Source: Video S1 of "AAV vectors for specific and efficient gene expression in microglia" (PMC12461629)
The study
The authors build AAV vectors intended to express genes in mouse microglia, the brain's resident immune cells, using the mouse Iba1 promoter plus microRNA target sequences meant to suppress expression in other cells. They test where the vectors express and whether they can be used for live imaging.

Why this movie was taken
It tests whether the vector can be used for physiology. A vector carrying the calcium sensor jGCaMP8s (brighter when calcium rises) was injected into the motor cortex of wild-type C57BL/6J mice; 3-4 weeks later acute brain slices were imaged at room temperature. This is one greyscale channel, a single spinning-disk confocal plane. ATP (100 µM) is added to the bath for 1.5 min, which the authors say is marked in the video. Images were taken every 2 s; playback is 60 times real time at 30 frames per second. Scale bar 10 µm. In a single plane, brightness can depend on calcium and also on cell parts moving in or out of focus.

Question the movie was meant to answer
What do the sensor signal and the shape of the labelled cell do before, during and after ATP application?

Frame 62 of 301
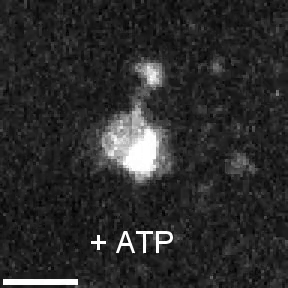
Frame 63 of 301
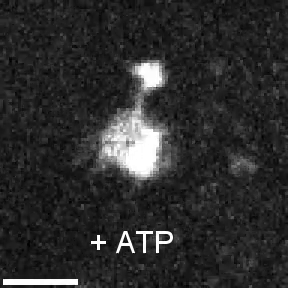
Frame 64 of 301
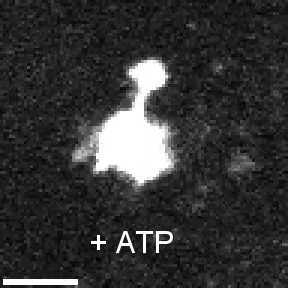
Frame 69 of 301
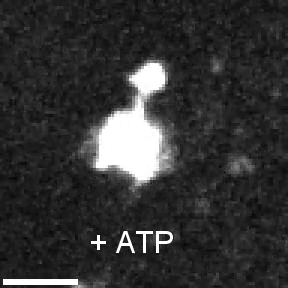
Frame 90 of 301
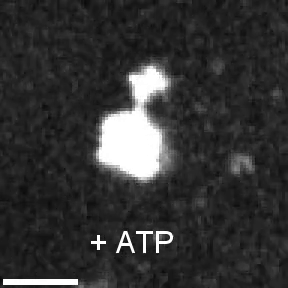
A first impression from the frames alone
The first rebound seems to start in the process, whereas the first response seems to start in the body. Seen: in frames 62-63 the sheet brightens one frame before the bulb. Around frame 130 the older process, including its stalk, rebrightens while the body is still losing saturation, and the body refills only in the next frame. Inference: the initiation site may move from body to process, for example if residual ATP, recovered receptors or refilled stores favour thin processes late in washout. Each order rests on a single 2 s frame, and body clipping could hide an earlier body rise.

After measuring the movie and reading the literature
No clear body-to-process switch in calcium onset
In this single cell the first ATP response began at the same frame in body and process and then rose fastest in the process, so although the process did lead one later flare-up by one frame (2 s), the movie gives no good evidence that the starting place moved from body to process.

What cannot be tested comes first. This is one cell, sampled every 2 s, with no calcium-insensitive reference and a body core that is 80-88% clipped throughout. No other movie carries a calcium sensor.

The reader saw the first ATP response start in the body and the first rebound start in the process, and suggested a moving initiation site. The rebound order is real in the readable pixels: at frame 130 the process gains 25.8% while the body loses 4.0%; at 131 the body gains 18.4%, at every clip limit tried.

The first response is different from what was described. At 62 the bulb rises by 10.5% and bulb-sized body patches by a median of 10.0%, a tie. Over whole compartments the body is the better detected at 62 (+10.9% against +5.8%), which speaks for the reader. But at 63 the bulb rises to 66% above baseline and none of 74 body patches reaches that, the highest being 43%; the body surges at 64. Without a clear body-first start there is no switch to explain.

Nor is 130 the first rebound: the process rises at 121 and the body at 122. These two events are also the only ones of their kind. Of 7 later body rises above 6%, 2 follow the process, 4 coincide with it and 1 has no process rise; late in the movie 0 of 12 process rises are followed by the body. The one-frame lag correlation (r=0.40, p=0.0018) drops to 0.10 (p=0.25) without these two events, and over 132-165 zero lag fits best, with some body-leading correlation.

The frame-130 change is a nearly uniform gain that reverses two frames later, with no lateral shift, as expected of calcium. Axial movement remains possible: a GFP process in mmc7 makes 8 of 237 steps above 18%, though mmc3 makes 0 of 300, and one faint noisy spot also rose at 130. Receptor recovery, refilled stores, residual ATP and fast filling of thin processes are all untested.

The paper reports a variable delay and peak amplitudes. Fig 6C samples this cell every 80 s; Fig 6A shows one late spike in another field's ROI. Neither gives body-process order. Process-dominated, mixed-direction microglial events are known from PMC12772526. What is left is two process-first flare-ups in one cell: a minor case, useful mostly as a correction.

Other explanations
1) Site shift from body to process (about 8%). For: whole-compartment rise at 62 is larger in the body, right flank +26%, 5.1 SD. Against: matched patches tie at 62 and the bulb leads at 63.
2) A process lead as a regular feature of this cell (about 12%). For: frame 63, 121-122, 130-131. Against: 2 of 7 later body rises, 0 of 12 late process rises followed, lag effect gone without two events.
3) Axial movement or focus makes the process flickers at 119, 121, 130 (about 12% as the main cause). For: GFP process in mmc7 makes 8 of 237 steps above 18% when large, 2 of them reversing, and 28 of 332 with smaller sizes included; one faint spot in the main movie rose 62% at 130 (spot SD 22%), another 16.6% (SD 29.5%); process and body move oppositely at 119-122. Against: mmc3 GFP process 0 of 300 steps above 18%; farspot only +3.7% at 130. Hard to apply to frame 63, part of the cell-wide ATP response. Not excluded for 130.
4) Clipping hides an earlier core rise (about 3% as full explanation). The core is unreadable; unclipped sheet fell at 130 and edges changed by less than 1 SD on the body's left and right.

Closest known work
Nearest: PMC12772526 (opened): in vivo microglial calcium events, mostly in processes, local or propagating toward or away from the soma; P2Y12 block reduces process but not soma events. Same: compartment-specific, mixed-direction events. Differs: in vivo, no bath ATP in the parts read, soma-entering events excluded from direction analysis. Left as new: only the frame-level order in one ATP-treated slice cell.
PMC7402678 (opened): 48% of cells in acute windows had process activity without somatic activity; process-soma waves after status epilepticus. Differs: in vivo, no ATP order in passages read.
PMC10791787 (opened; abstract): slice microglia, about 5 times more transients in single processes than somata. Differs: no onset order in passages read.
PMC4424843 (opened): laser injury, soma and process transients. Differs: stimulus, no onset order in passages read.
PMC9868579 (abstract only): model of ATP-induced microglial waveforms.

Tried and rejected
My earlier claim that the process leads throughout: withdrawn, because 62 is a tie and only 2 of 7 later body rises are process-led. A general lag rule: gone when two events are removed. Duplicate or spliced frames: none. Lateral drift: 0-0.1 px at key frames. Display gain: background mean about 33-38. Clip threshold: same order at three limits. Focus jitter by faint spots: farspot steady, two small spots noisy and one up 62% at 130, so not excluded.

